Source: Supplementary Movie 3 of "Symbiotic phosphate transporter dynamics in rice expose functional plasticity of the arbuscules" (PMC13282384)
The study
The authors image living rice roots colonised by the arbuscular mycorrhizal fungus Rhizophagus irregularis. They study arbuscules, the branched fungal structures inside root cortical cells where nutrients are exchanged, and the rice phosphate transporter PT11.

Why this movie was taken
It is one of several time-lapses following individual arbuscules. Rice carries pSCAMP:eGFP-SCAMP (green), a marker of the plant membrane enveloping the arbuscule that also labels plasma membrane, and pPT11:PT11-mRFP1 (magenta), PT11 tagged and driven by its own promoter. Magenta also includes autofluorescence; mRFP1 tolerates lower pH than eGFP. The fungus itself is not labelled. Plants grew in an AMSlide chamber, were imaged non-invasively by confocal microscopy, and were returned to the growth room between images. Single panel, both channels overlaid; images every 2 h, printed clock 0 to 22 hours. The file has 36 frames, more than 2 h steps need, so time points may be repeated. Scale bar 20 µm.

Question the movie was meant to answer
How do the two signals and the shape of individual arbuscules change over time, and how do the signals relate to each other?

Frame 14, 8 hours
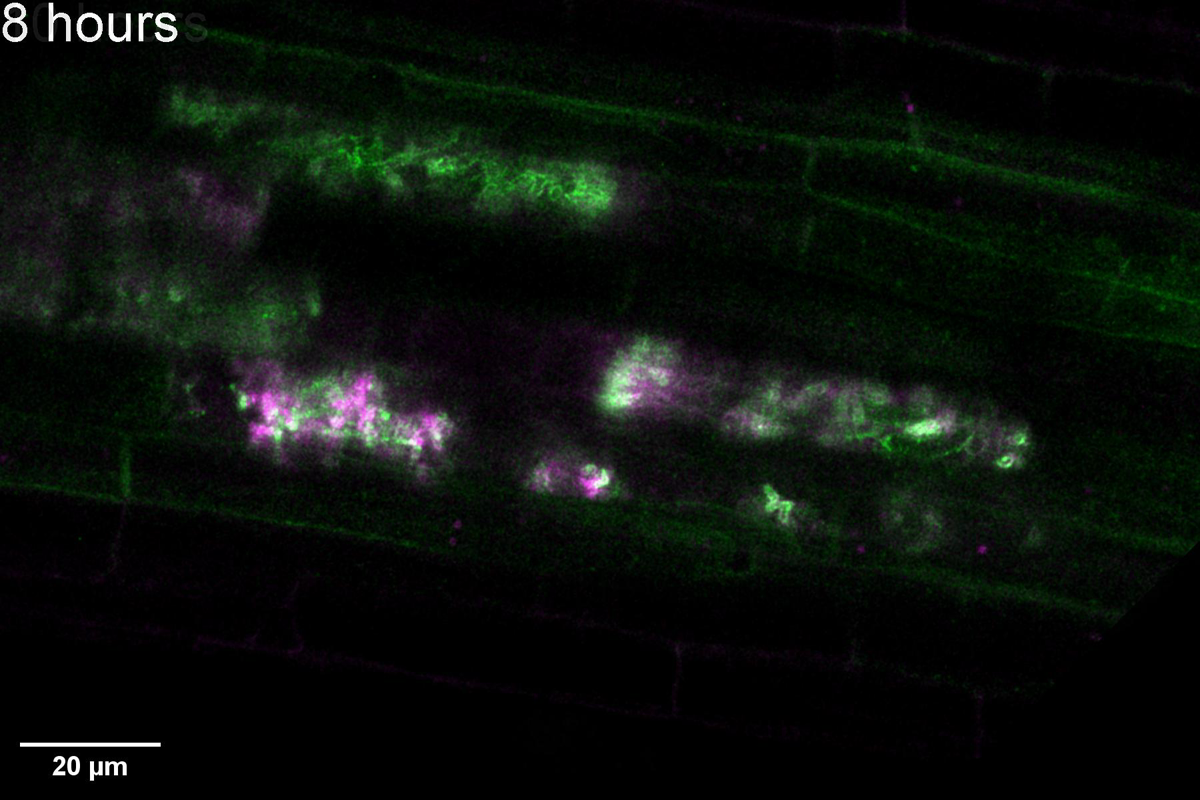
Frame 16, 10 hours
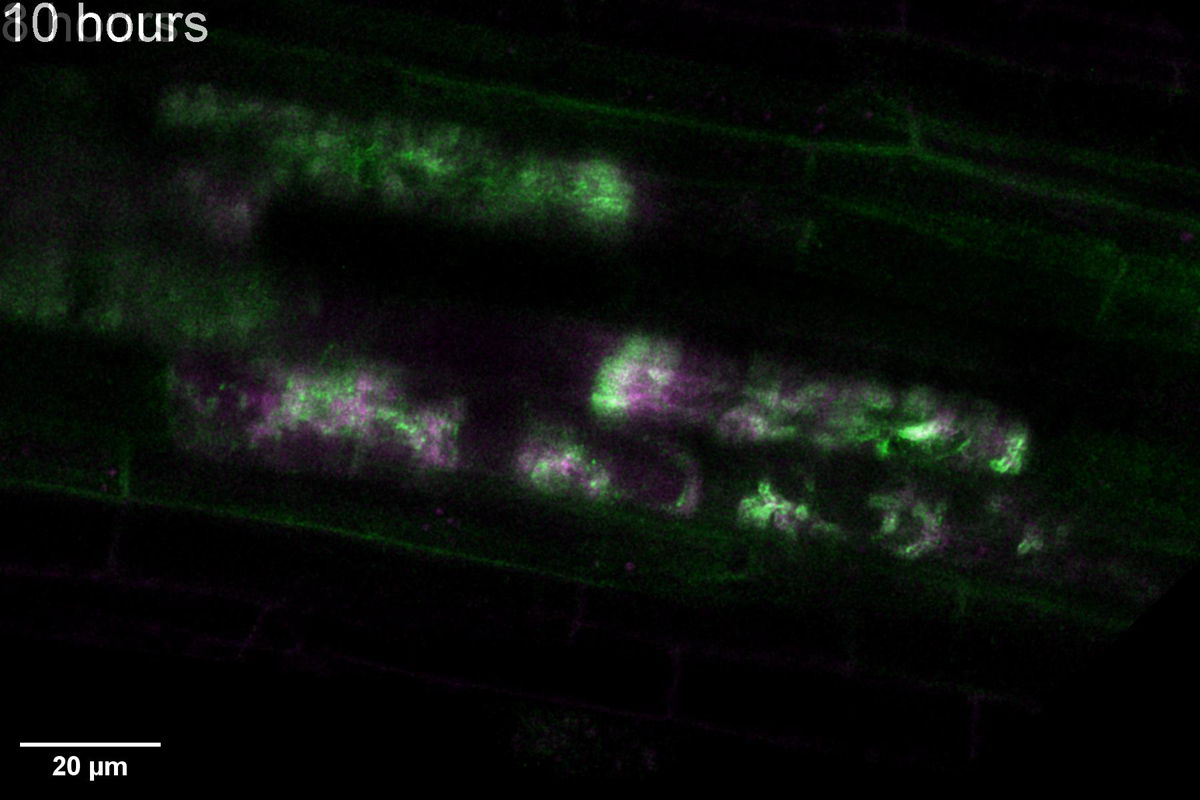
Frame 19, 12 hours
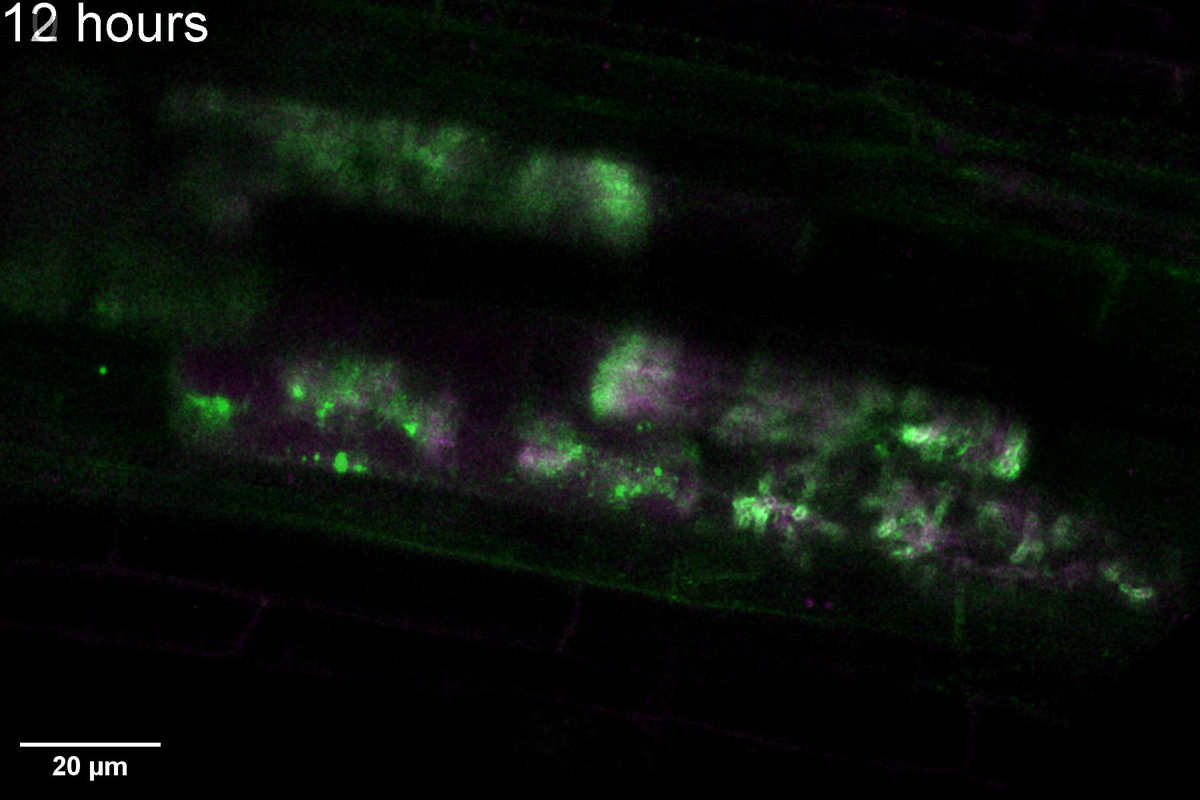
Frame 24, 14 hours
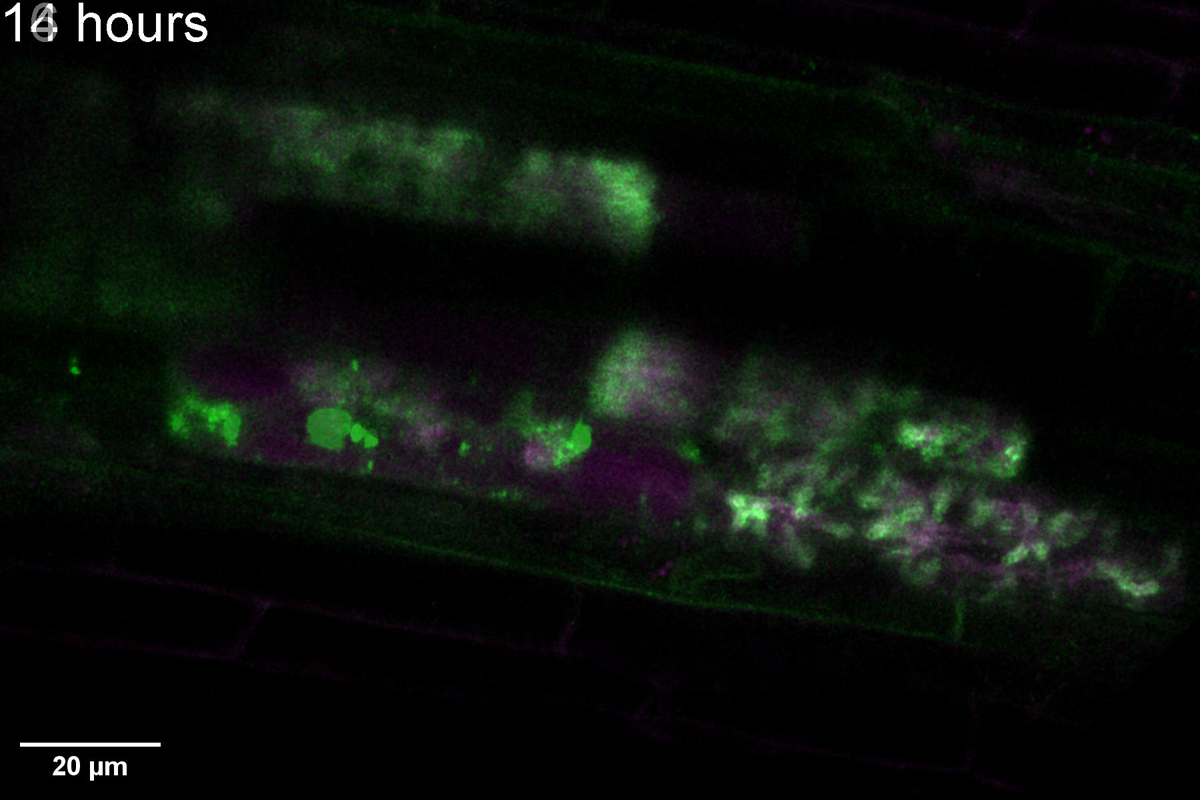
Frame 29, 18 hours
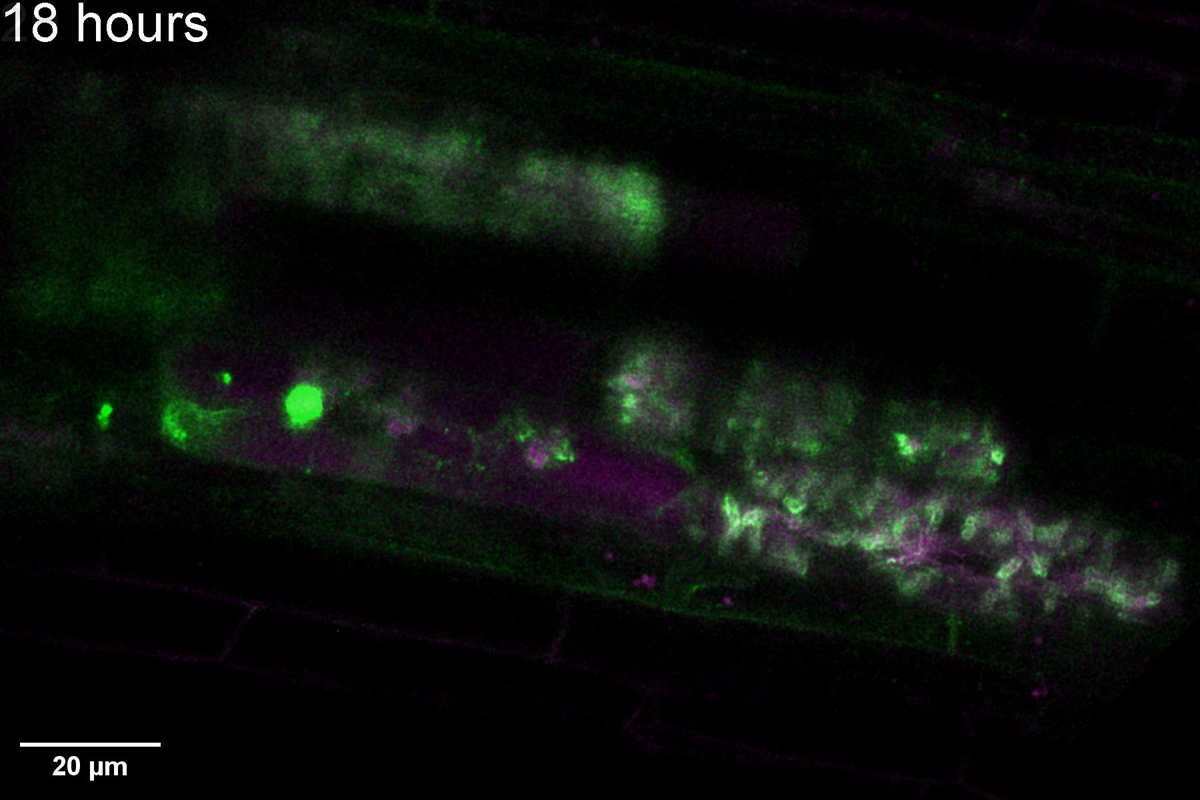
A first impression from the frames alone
SCAMP and PT11 signals from one periarbuscular membrane separate into different destinations. Seen: at 8 h both signals overlap on condensed branches. By 12-14 h SCAMP is in compact bodies with little PT11-channel signal, while PT11-channel signal stays in weak clumps and in a smooth haze without SCAMP. Established: eGFP loses fluorescence in acid, while mRFP1 tolerates it. Quenching alone could explain haze without eGFP, but not bright eGFP bodies lacking mRFP1. Inference: the membrane may be sorted, with SCAMP retrieved or retained in neutral compartments and PT11 sent to the vacuole, or PT11 may be removed before the bodies form. SCAMP bodies could also come from a separate endosomal pool.

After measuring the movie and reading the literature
Two membrane markers part as arbuscules collapse
When a rice cell's arbuscule collapses, the phosphate transporter's red signal leaves the membrane and a red haze fills much of the cell, while the green membrane marker stays bright around the remains and in compact bodies; the paper already reports this.

The decisive test of the first reader's idea, following SCAMP from branches into the bodies, cannot be run on these movies. What can be tested is whether the two signals part, and they do.

Rice wraps the arbuscule in a plant membrane and dismantles it within hours. In this cell the green (SCAMP) to red (PT11) pixel correlation is 0.84 at 8 h, 0.50 at 12 h and 0.21 at 16 h. The condensed mass at 8 h has R/G 1.05; compact bodies at 12-16 h have 0.14-0.52. Total green is flat to 16 h, total red falls 39%, and a smooth red haze grows at one end. Compression near bright green prevents claiming zero red in bodies.

Across five two-colour movies, correlation fell below 0.6 in 16 of 17 collapsing cells and 0 of 4 uncollapsed ones. The exception, cell ii of this movie, ended at 0.61; one control drifted to 0.64. Haze was less regular: 13 of 17 collapsing cells at the end, none of two in Movie 2, and 2 of 4 controls. Separation is therefore well supported; haze as its universal partner is not.

The best explanation is divergent fate. PT11 leaves the membrane and mRFP1 persists in the vacuole, while SCAMP remains on the remnant and in spots. Acid quenching cannot explain bright green bodies low in red. The paper supplies most of the tag control: PT11-eGFP also disappears at late collapse, and the two PT11 tags agree on the membrane. In one Movie 6 cell the haze zone exists while branches are still resolved, so some delivery precedes collapse.

Sorting is unproven. Green bodies low in red exist in Movie 4 before PT11 arrives, so a separate SCAMP pool is equally plausible. The largest body could even be a nucleus, since free eGFP marks nuclei brightly. Residual magenta clumps may be autofluorescence.

The source paper reports the core result. It says PT11 is absent at collapsed arbuscules with only vacuolar mRFP1 visible, plots high eGFP with little mRFP1 on the late-collapse clump (Fig. S8v), and shows the same with four fungi (Fig. 4). SCAMP punctae at collapse were also known. What remains open is the origin and identity of the SCAMP bodies; photoconverting SCAMP on branches before collapse would settle it.

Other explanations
1. Bodies are a separate endosomal or newly made SCAMP pool, PT11 simply turned over: about 50% for the bodies. For: bright green bodies with R/G about 0.1 in Movie 4 at 0 h, before PT11 appears there; the paper infers PT11 expression ceases at collapse. Against: flat green total while the mass fades, which only hints at redistribution.
2. Acid quenching of eGFP alone: explains haze without green, not bright green bodies low in red. Under 10%.
3. Autofluorescence in the magenta channel: likely for part of the residual clumps (Fig. S6Biv; Fig. 1Bv), unlikely for the growing haze.
4. Focus, z-range or display change: under 5%; 4 of 4 uncollapsed cells stay above 0.6, though one drifts to 0.64.
5. Largest green body is a nucleus with cleaved eGFP, or autofluorescent: about 15% for that body. For: free eGFP fills a nucleus brightly in Fig. S7Cii; the body is smooth and 6-7.5 um. Against: several bodies of different sizes at 12-16 h, and dark, apparently nuclear gaps outlined by SCAMP in Movie 5 (identity inferred). No green autofluorescence control for it.

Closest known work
Nearest: PMC13282384 (source, opened): same line, same separation, in text, Figs 3C, 4 and S8v and the movies. Left as new: only time curves of the separation and the open question of where SCAMP bodies come from; no new finding.
PMC11808451 (AMSlide, opened): same eGFP-SCAMP line, mobile SCAMP punctae at collapse, also credited to Kobae and Fujiwara (not opened); no PT11 channel.
PMC13655796 (review, opened): cites Pumplin and Harrison 2009 and Kobae and Hata 2010 (not opened) for PT4-GFP and PT11-GFP undetectable at degenerating arbuscules; says factors removing PT4/PT11 are largely unknown; describes Arabidopsis PHT1;1 going to the vacuole.
PMC6224560 (ARK1, opened): ARK1-mRFP around collapsing branches; no SCAMP comparison.

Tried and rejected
Repeated or blended frames (frames 35 and 36 identical; one clean frame per time for this cell). Clipping: no clipped red pixels in this cell except 74 at 8 h, in the times printed before output was cut. Gain change: empty cell flat. Threshold 70 picked whole arbuscules, so 110 was used for bodies. Body lineage from earlier red at its position gave mixed values (R 161 and 121 at 8 h for the 16 and 18 h positions, 24 and 30 for 20 and 22 h), so no lineage claim. Haze-pixel onset from a check was dropped: it counts magenta-rich branches and fires in controls. An earlier statement that haze precedes collapse in Movie 5 rested on that measure and is withdrawn. Literature searches found no closer two-marker study.

